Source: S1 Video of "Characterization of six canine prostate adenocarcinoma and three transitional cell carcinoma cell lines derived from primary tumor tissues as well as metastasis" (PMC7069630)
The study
The authors profile nine cell lines grown from dog prostate and bladder tumours, comparing them with the original tissue and measuring growth, marker expression and response to drugs.

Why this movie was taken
It is one of nine videos, one per cell line, that document morphology and growth behaviour in ordinary culture. This one shows TihoDPro Adcarc1258 (formerly CT1258), from a primary prostate adenocarcinoma. No drug treatment is described for these videos. Cells were seeded at 7,500 per well in a 96-well plate and kept warm, humidified and supplied with CO2. The image is a single greyscale view with no fluorescent marker, so no colour reports anything. The same position was imaged at 100x magnification every 15 min for a nominal 72 h; the printed clock (days:hours:minutes:seconds) runs from 0 to about 69.5 h. Each time point seems to appear in about two movie frames. Scale bar 100 µm.

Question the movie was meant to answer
How do these cells look, attach, arrange themselves and change in number over about three days in culture?

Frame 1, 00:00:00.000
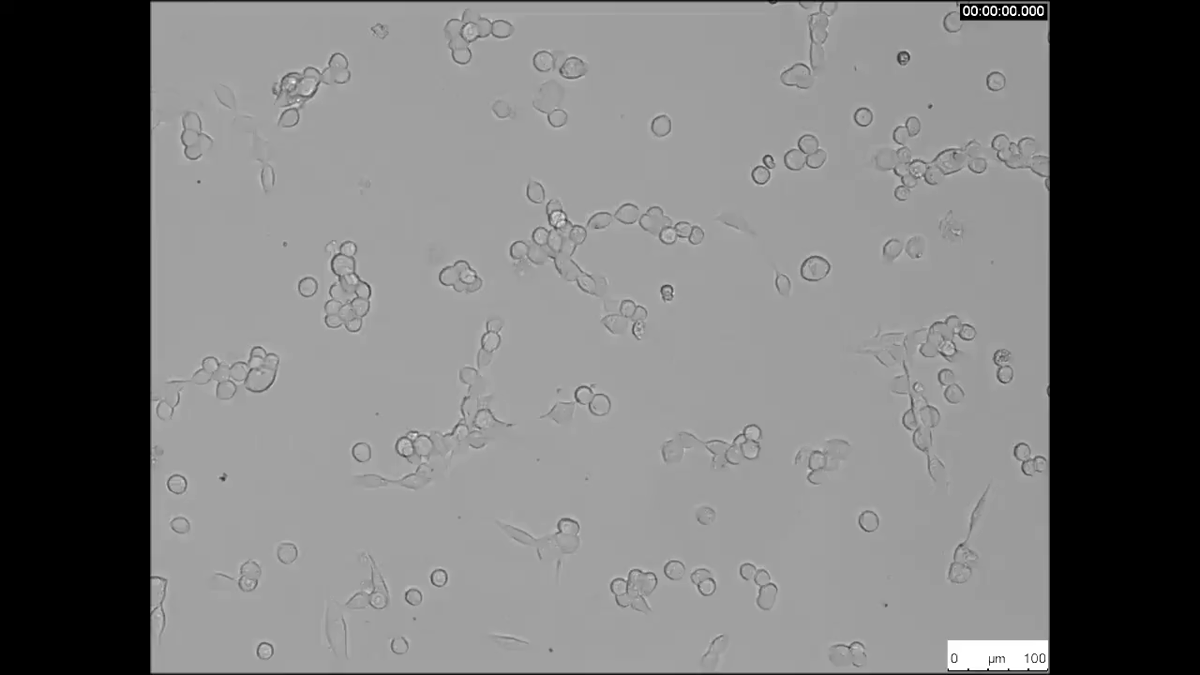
These are cancer cells from a dog's primary prostate adenocarcinoma, an epithelial tumour, living on plastic without stroma or basement membrane. To grow here, such cells normally settle, bind adsorbed matrix proteins through integrins, and push out actin-driven protrusions that flatten them; cadherin junctions may hold neighbours together, and each cell rounds up again to divide. With no drug and no marker, the movie asks how far this line attaches, whether it spreads, scatters or stays clustered, and how quickly division outpaces death.

At the start the population is sparse and only partly attached. Most cells are still spheres roughly 20 µm across, as expected soon after detachment and seeding, though a loosely adherent line could look the same. A minority have already flattened into faint, thin spindles or drawn out tapered processes, so adhesion has begun unevenly. Many cells sit in short chains and grape-like clumps, which could reflect incomplete dissociation, early cell–cell adhesion or both. A few are much larger than their neighbours, perhaps polyploid or preparing to divide; one frame cannot say. Small, dark, granular bodies are probably cells that died during handling. Most of the plastic is open, leaving ample room for spreading and proliferation.

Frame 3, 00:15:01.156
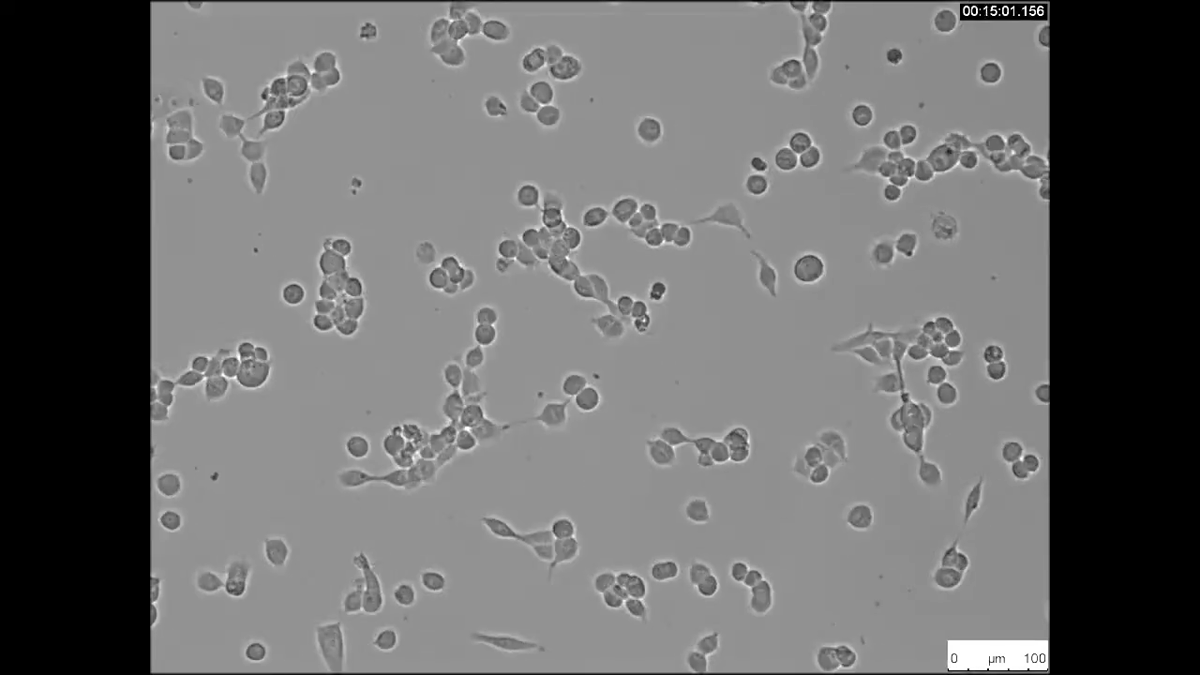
Within 15 minutes these cells are continuing to attach and probing the plastic unevenly, too early for growth to add many cells. A wedge-shaped cell and a tapered cell near the large sphere, joined by a faint thread at 0 h, now look separate: the wedge keeps a trailing tail and the tapered cell has become a spindle with a process at each end. Several lone cells that were nearly round now have corners. Actin-driven protrusion anchored by new integrin adhesions would probably produce this, though the focus also changed, making thin cells easier to see and exaggerating any spreading. For the same reason, my earlier "minority" of flattened cells was probably an undercount.

Most clumps and chains keep their members, which favours real cell–cell adhesion without proving it. A slender process now seems to link a cell to a nearby chain. In that chain, one area has become bubbly, perhaps membrane blebbing during spreading or early death. The large cell remains round and undivided. A lone sphere below the centre has stretched into a peanut with a shallow waist, as a cell entering cytokinesis would, so at least one cell is probably already dividing.

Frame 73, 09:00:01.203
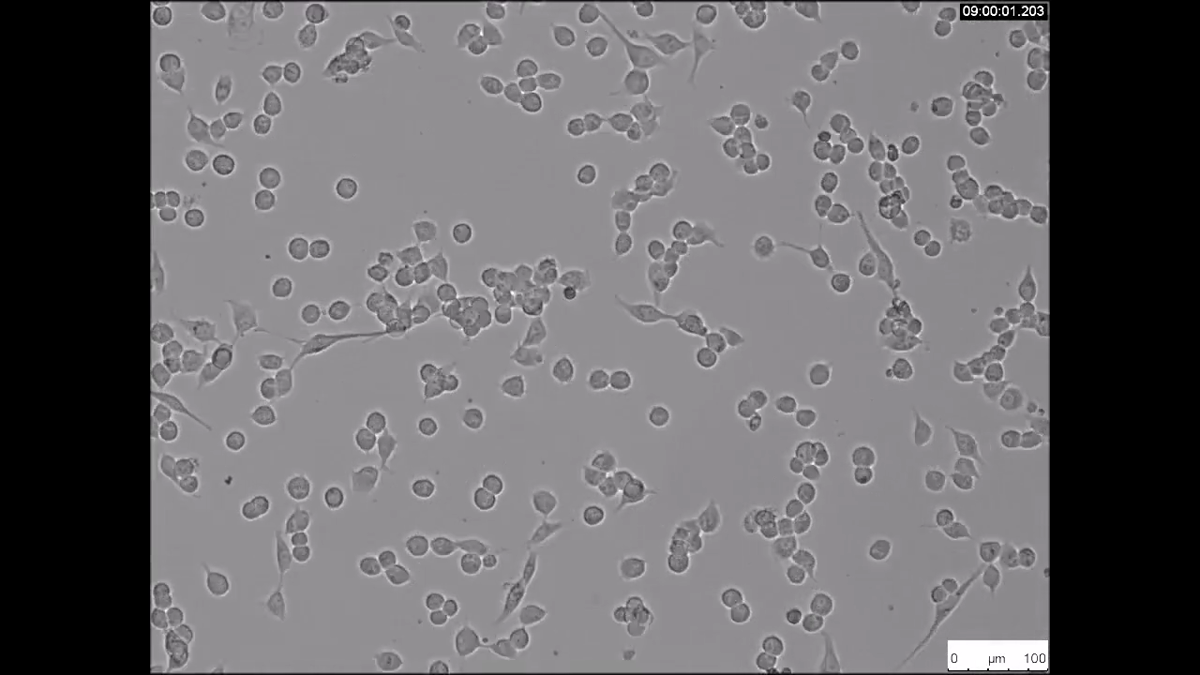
These carcinoma cells first spread and then largely round up again, while staying motile and dividing. Most flatten within 1–2 h, and spindles with long processes still bridge neighbours at 3–4.5 h; from about 6 h to 9 h spheres, pairs and short chains predominate. The large sphere shows the cycle in one cell: it flattens into a broad disc by 1 h, grows arms and crawls to a nearby chain, then is round again by about 4 h, still undivided. More probably than mitosis, integrin adhesions here are weak and turn over quickly, letting actomyosin tension pull cells back; changing medium conditions could also contribute. Some still extend long spindles, including one reaching a clump.

Division itself is visible. At least a dozen lone cells cleave into two smaller daughters between 2.5 and 9 h, and cells that round up from a spread shape to divide do so within about 45 min, too briefly to explain so many spheres.

One dark granular body, probably a dead cell or debris, stays in place, so the rearrangement around it reflects real cell movement rather than stage drift. Groups lose their original outlines and form elsewhere, which revises my earlier reading: contacts are adhesive but short-lived, not stable epithelial junctions. More cells now occupy the plastic; settling or migration into view may add to division.

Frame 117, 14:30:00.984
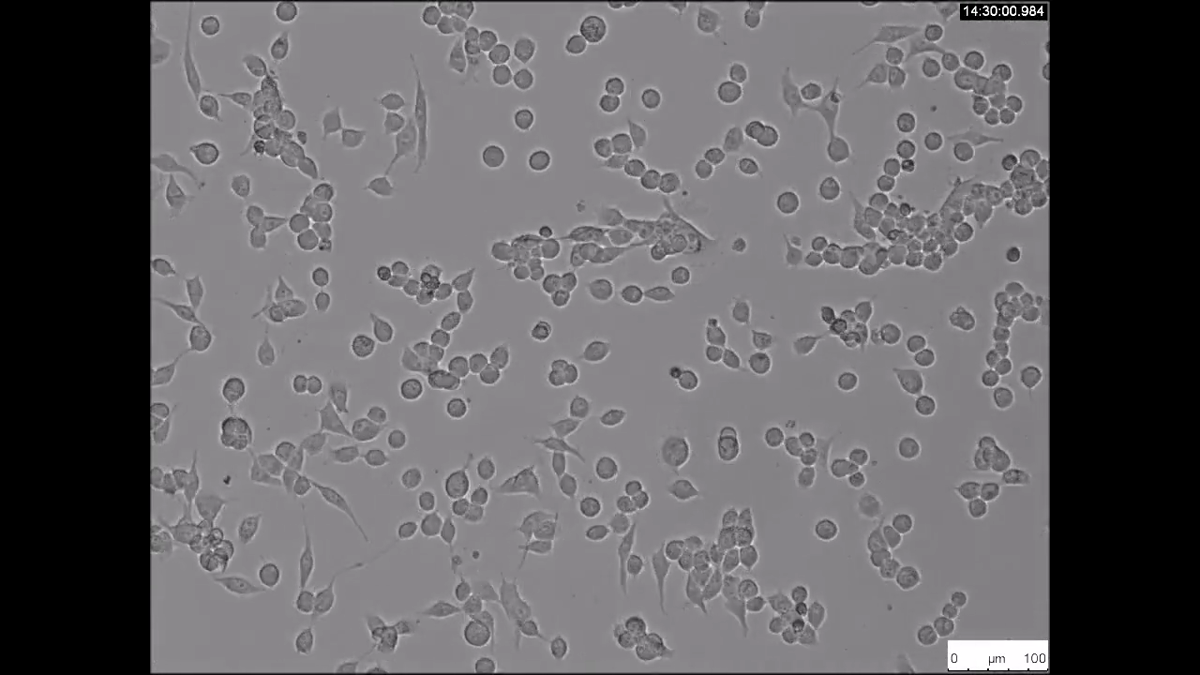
These carcinoma cells are gathering into larger aggregates while staying motile. Near the right side, separate short chains draw together, form a compact cluster by about 12.5 h, then merge with a neighbouring cluster into one broad band by 14.5 h. A flattened, tapered cell sits between the two clusters just before they join, so spread cells may bridge and pull groups together; chance collision followed by cadherin-type adhesion could do the same. The granular body near the left edge has not moved, so this is cell movement.

Spindles and tapered cells are again common, especially toward the lower left. That corrects my picture of a population mainly rounding up: rounding looks reversible, probably reflecting repeated turnover of weak adhesions. Contacts do break, but the net trend in these areas is coalescence.

Cell number appears modestly higher, and division contributes: at least nine lone spheres cleave into two smaller daughters between about 10.5 and 13.5 h. Cells inside clumps cannot be scored this way, and migration across the field edge may add to the count. Some of the larger spheres could be polyploid. Dark, granular cells persist within several clumps, suggesting limited death alongside growth.

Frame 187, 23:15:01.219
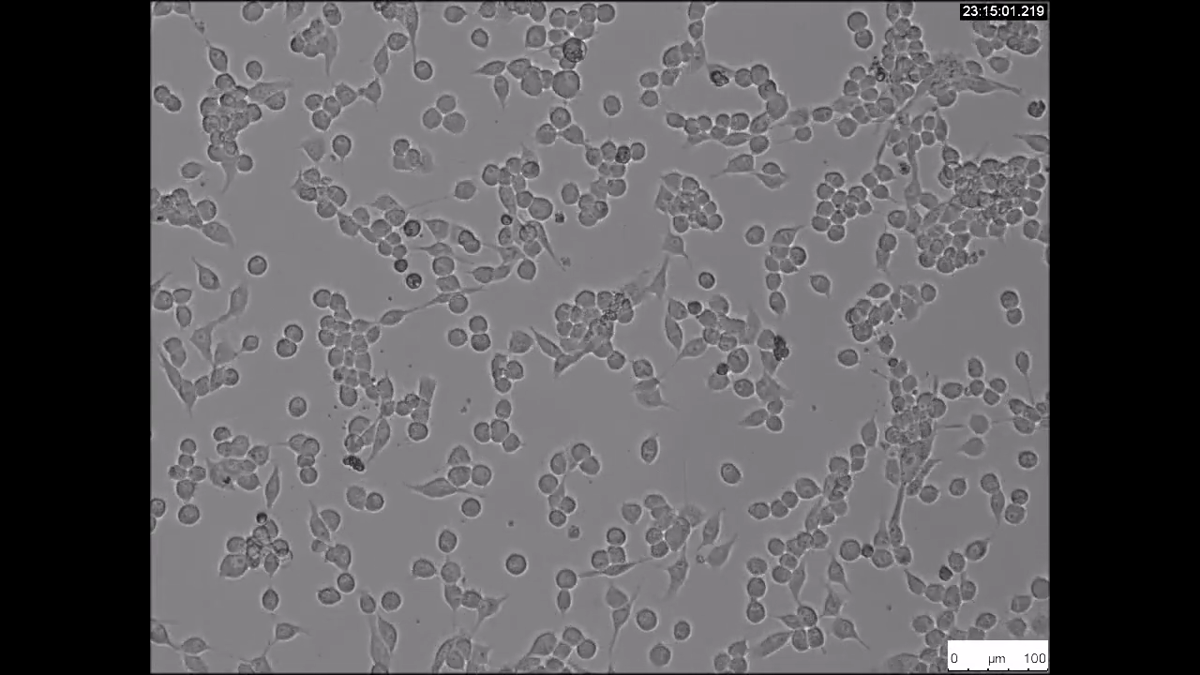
These carcinoma cells are growing as shifting aggregates, and division probably drives most of the increase. Cells have become more numerous across the whole field, which migration from one side would not easily explain, and at least eight more lone cells cleave into paired daughters in this interval. One unusually large sphere does so at about 20.5 h, so some large cells are simply preparing to divide.

The merged band I described does not hold: by about 17 h its outer arm has separated, while cells at its right end pack into a dense, apparently layered mass by 20 h. Contacts therefore seem strong enough to compact cells but weak enough to exchange members. A large flattened cell, apparently the same one, moves from the central clump toward the right over several hours with round cells around it. It may be towing them, or they may be moving independently alongside. Long spread cells also link aggregates near the upper right by 23 h.

Death continues alongside growth: one dark, granular group left of centre is surrounded by small fragments by about 18 h, consistent with apoptosis or later lysis.

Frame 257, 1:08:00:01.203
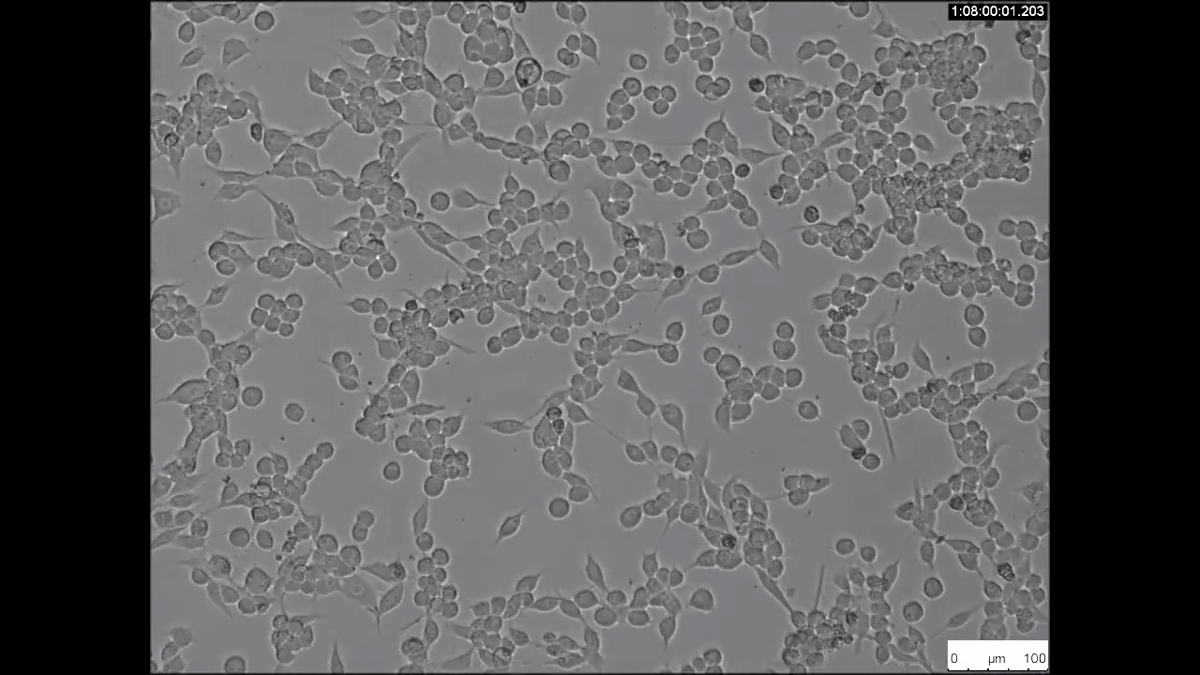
The carcinoma population is still growing, and its shifting aggregates are joining into a loose, branching network. Cells are clearly more numerous across the whole field, which again points to division, although open plastic remains and room is not yet limiting.

Links form and fail within hours. Toward the lower right, cells line up into a long arc by about 25 h that has broken by 26 h; elongated cells bridging groups right of centre at 29 h have largely separated by 30.5 h. Contact area seems to matter: a compact island there enlarges, meets the crowded mass beside it by about 29 h and stays joined, with cells packed and apparently piled by 32 h. Many weak cadherin-type contacts would probably hold where a single-file chain snaps under traction.

A large sphere near the top, apparently the same one throughout, shows no division and becomes ring-like with internal compartments from about 29 h. It may be vacuolating, degenerating or enclosing another cell. Dark, granular cells remain a minority, so growth still outpaces death.

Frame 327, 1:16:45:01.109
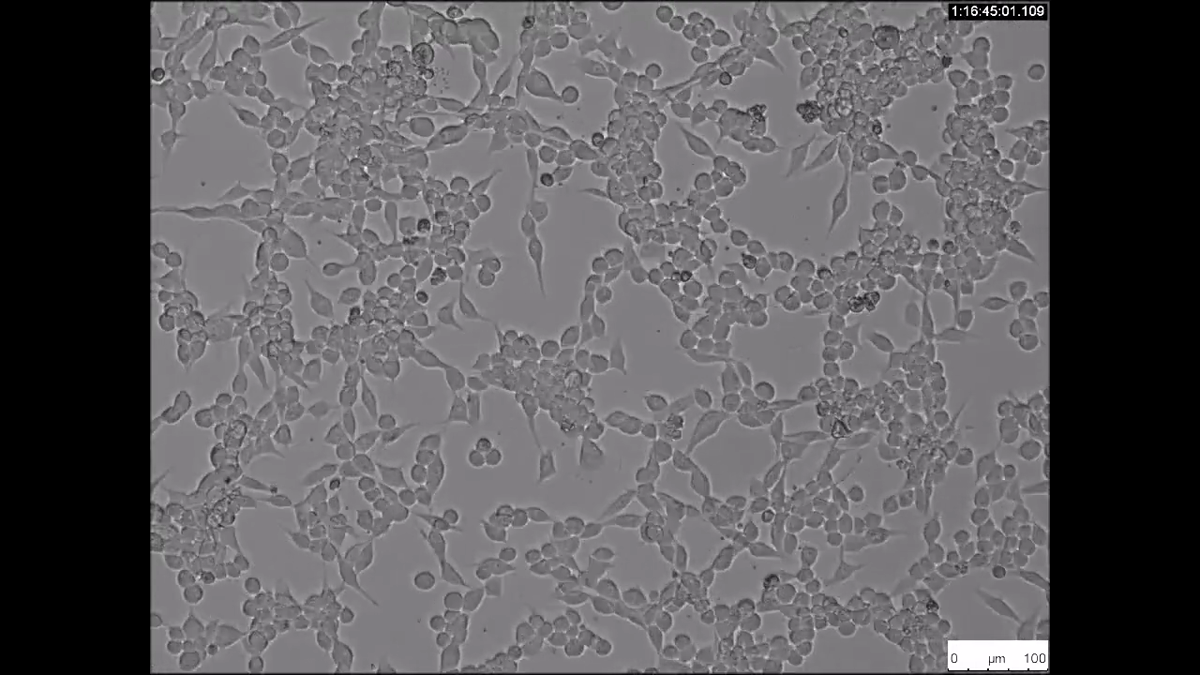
The carcinoma cells are still multiplying, and their network is coarsening into thick, multilayered cords and clumps around cell-free gaps. Cells are more numerous in most areas, yet bare plastic persists, so they seem to prefer piling on one another over spreading into a monolayer, probably because cell-cell adhesion outcompetes their weak grip on the plastic.

The joined mass in the upper right corrects my idea that broad contacts hold. By about 36 h it has separated into a column and a clump; the column thins, then parts between about 39 and 41 h. Its upper part becomes a compact clump with spindle cells fanning from its lower edge, while its lower part stays in a cord joined to the right-hand band. This suggests traction and contraction pulled it apart, though cells could simply have migrated away.

The ring-like sphere, if correctly followed, drifts left, deforms, and ends granular and undivided beside a dense clump, making degeneration more likely. Dark, granular cells now sit in small groups on several aggregates: death continues, but growth outpaces it.

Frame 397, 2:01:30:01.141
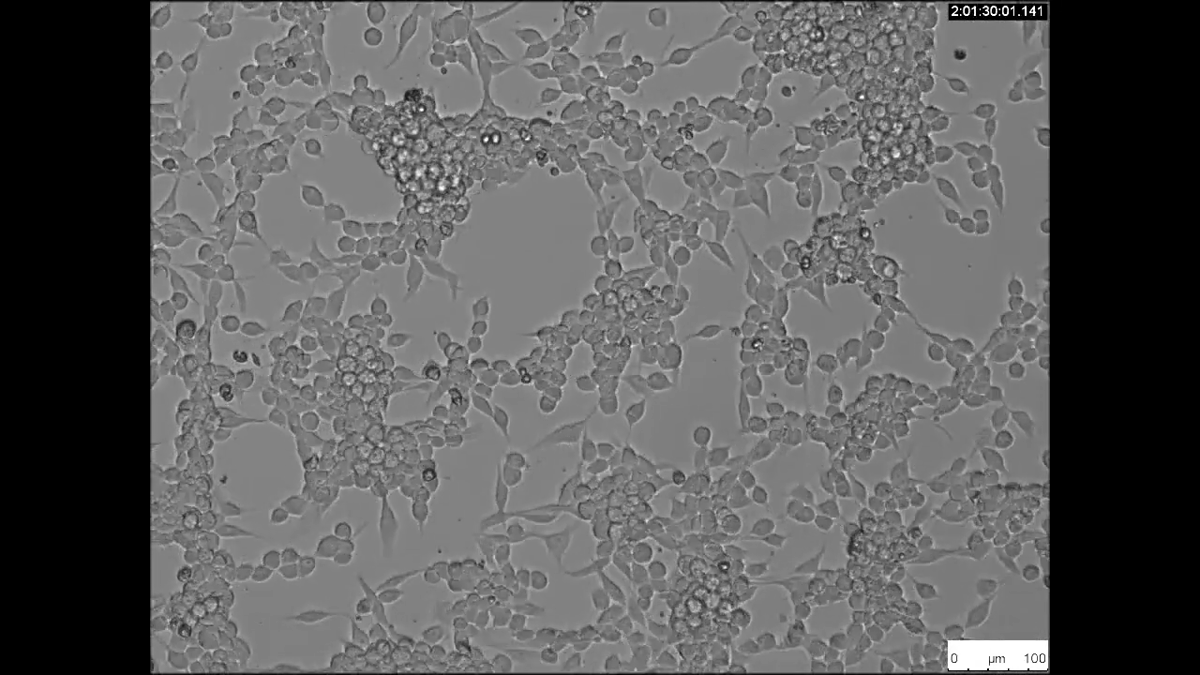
The carcinoma aggregates are contracting from flat networks into compact, three-dimensional mounds. The broad, loose sheet in the upper left draws together from about 45 h into a dense wedge by 48 h. Its cells now have bright centres, as rounded cells lifted above the focal plane would, and bare plastic opens beside it. Actomyosin tension transmitted through cell-cell contacts, against weak grip on the plastic, would probably cause this; division within the clumps may add to the piling.

The upper-right clump and right-hand band, which I described as separate, join between about 44 and 46 h into one thick mass, so even a large split is reversible. Slender links remain fragile: a chain joining the central clump to a smaller right-hand one at 45 h thins, then fails by 48 h.

The ring-like sphere breaks into dark granular bodies by about 44 h, and another large granular sphere on the upper-right clump fragments at about the same time; both probably died without dividing. Other dark cells remain scattered, often at clump edges, without obvious widespread death. Growth probably continues, but the covered area stalls while cells pile up, so it no longer tracks number.

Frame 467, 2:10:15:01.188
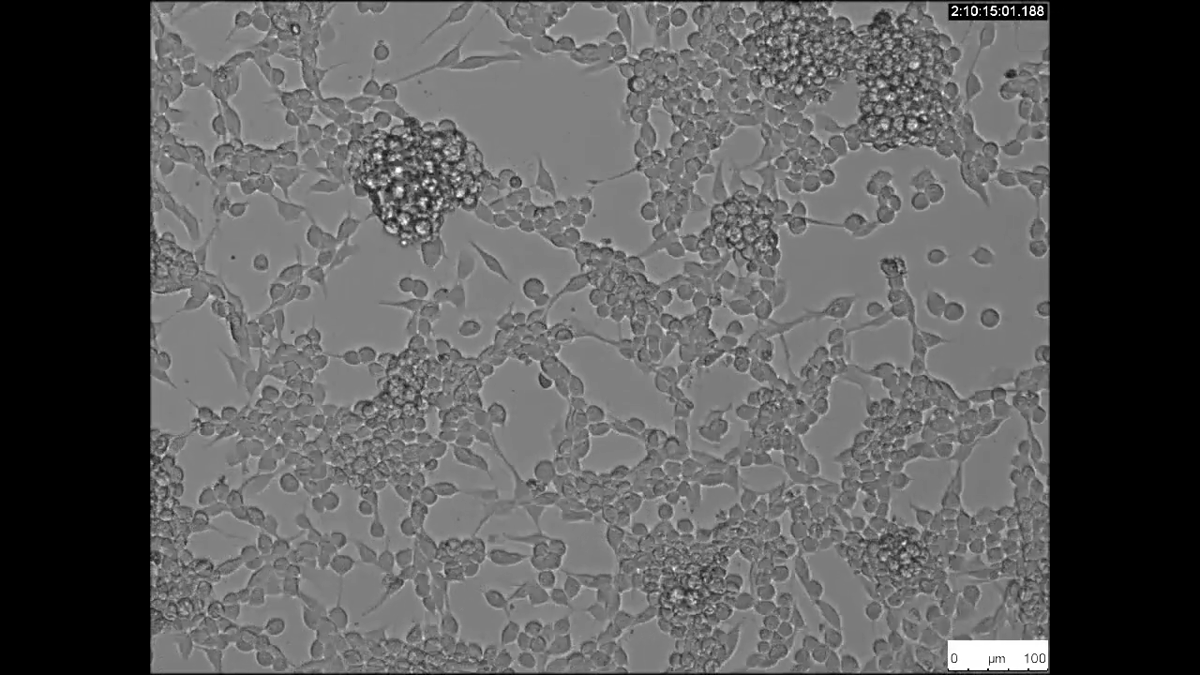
The largest carcinoma aggregate is rounding into a spheroid-like mass, as expected when cohesive cells under actomyosin tension minimise their exposed surface. The upper-left wedge draws in its right-hand arm and becomes a compact, sharply bounded mass by about 54 h, then mostly holds that shape. Its bright and dark mottling probably reflects thickness, so it need not mean death inside.

Compaction is not general, which corrects my last note. The clump left of centre flattens and loosens, while the central one tightens by about 55 h, then stretches toward the spheroid. A chain leaving the spheroid detaches by about 57 h, then reconnects it to that clump by 58 h, with spindle cells spanning the gap beforehand. The upper-right mass develops a deepening cleft, perhaps contracting around two centres.

One isolated sphere beside the spheroid stays round and undivided for about six hours, too long for ordinary mitosis; it is probably poorly spread or arrested.

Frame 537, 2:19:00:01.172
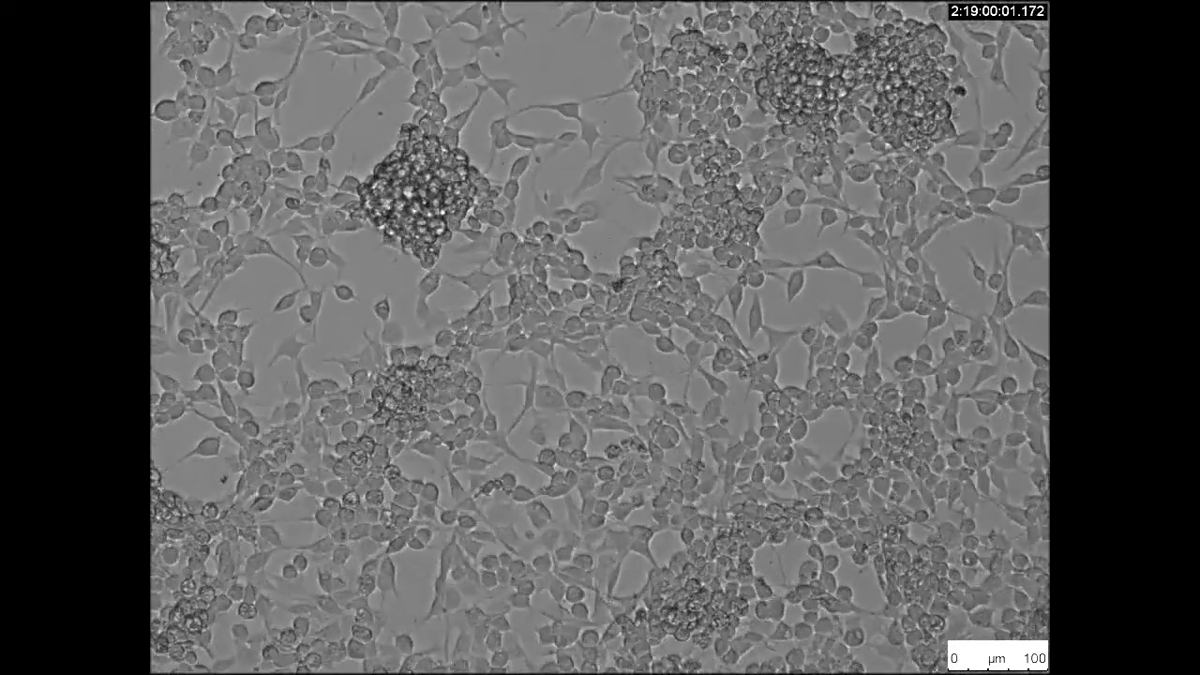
The carcinoma cells between the aggregates are now spreading and dispersing, while the largest masses stay compact. Spindle and polygonal cells extend into many cell-free gaps, including the open plastic on the right where mostly lone spheres sat at 58 h, and thick cords across the lower half blur into a patchy, flatter layer. Matrix deposited by the growing population may have improved integrin grip; fresh spreading after division or another reversible swing in adhesion could do the same. This weakens my view that these cells simply prefer piling.

The spheroid holds its shape, and the upper-right mass resolves into two rounded bodies that still touch at 67 h, supporting contraction around two centres. Smaller mounds are less stable: the lower-right one stays dense until about 62.5 h, then loosens, perhaps because too few layers hold it together.

Growth probably continues. Granular cells gather near the centre by about 64–65.5 h, then look less clustered by 67 h; some are probably dying, without widespread loss.

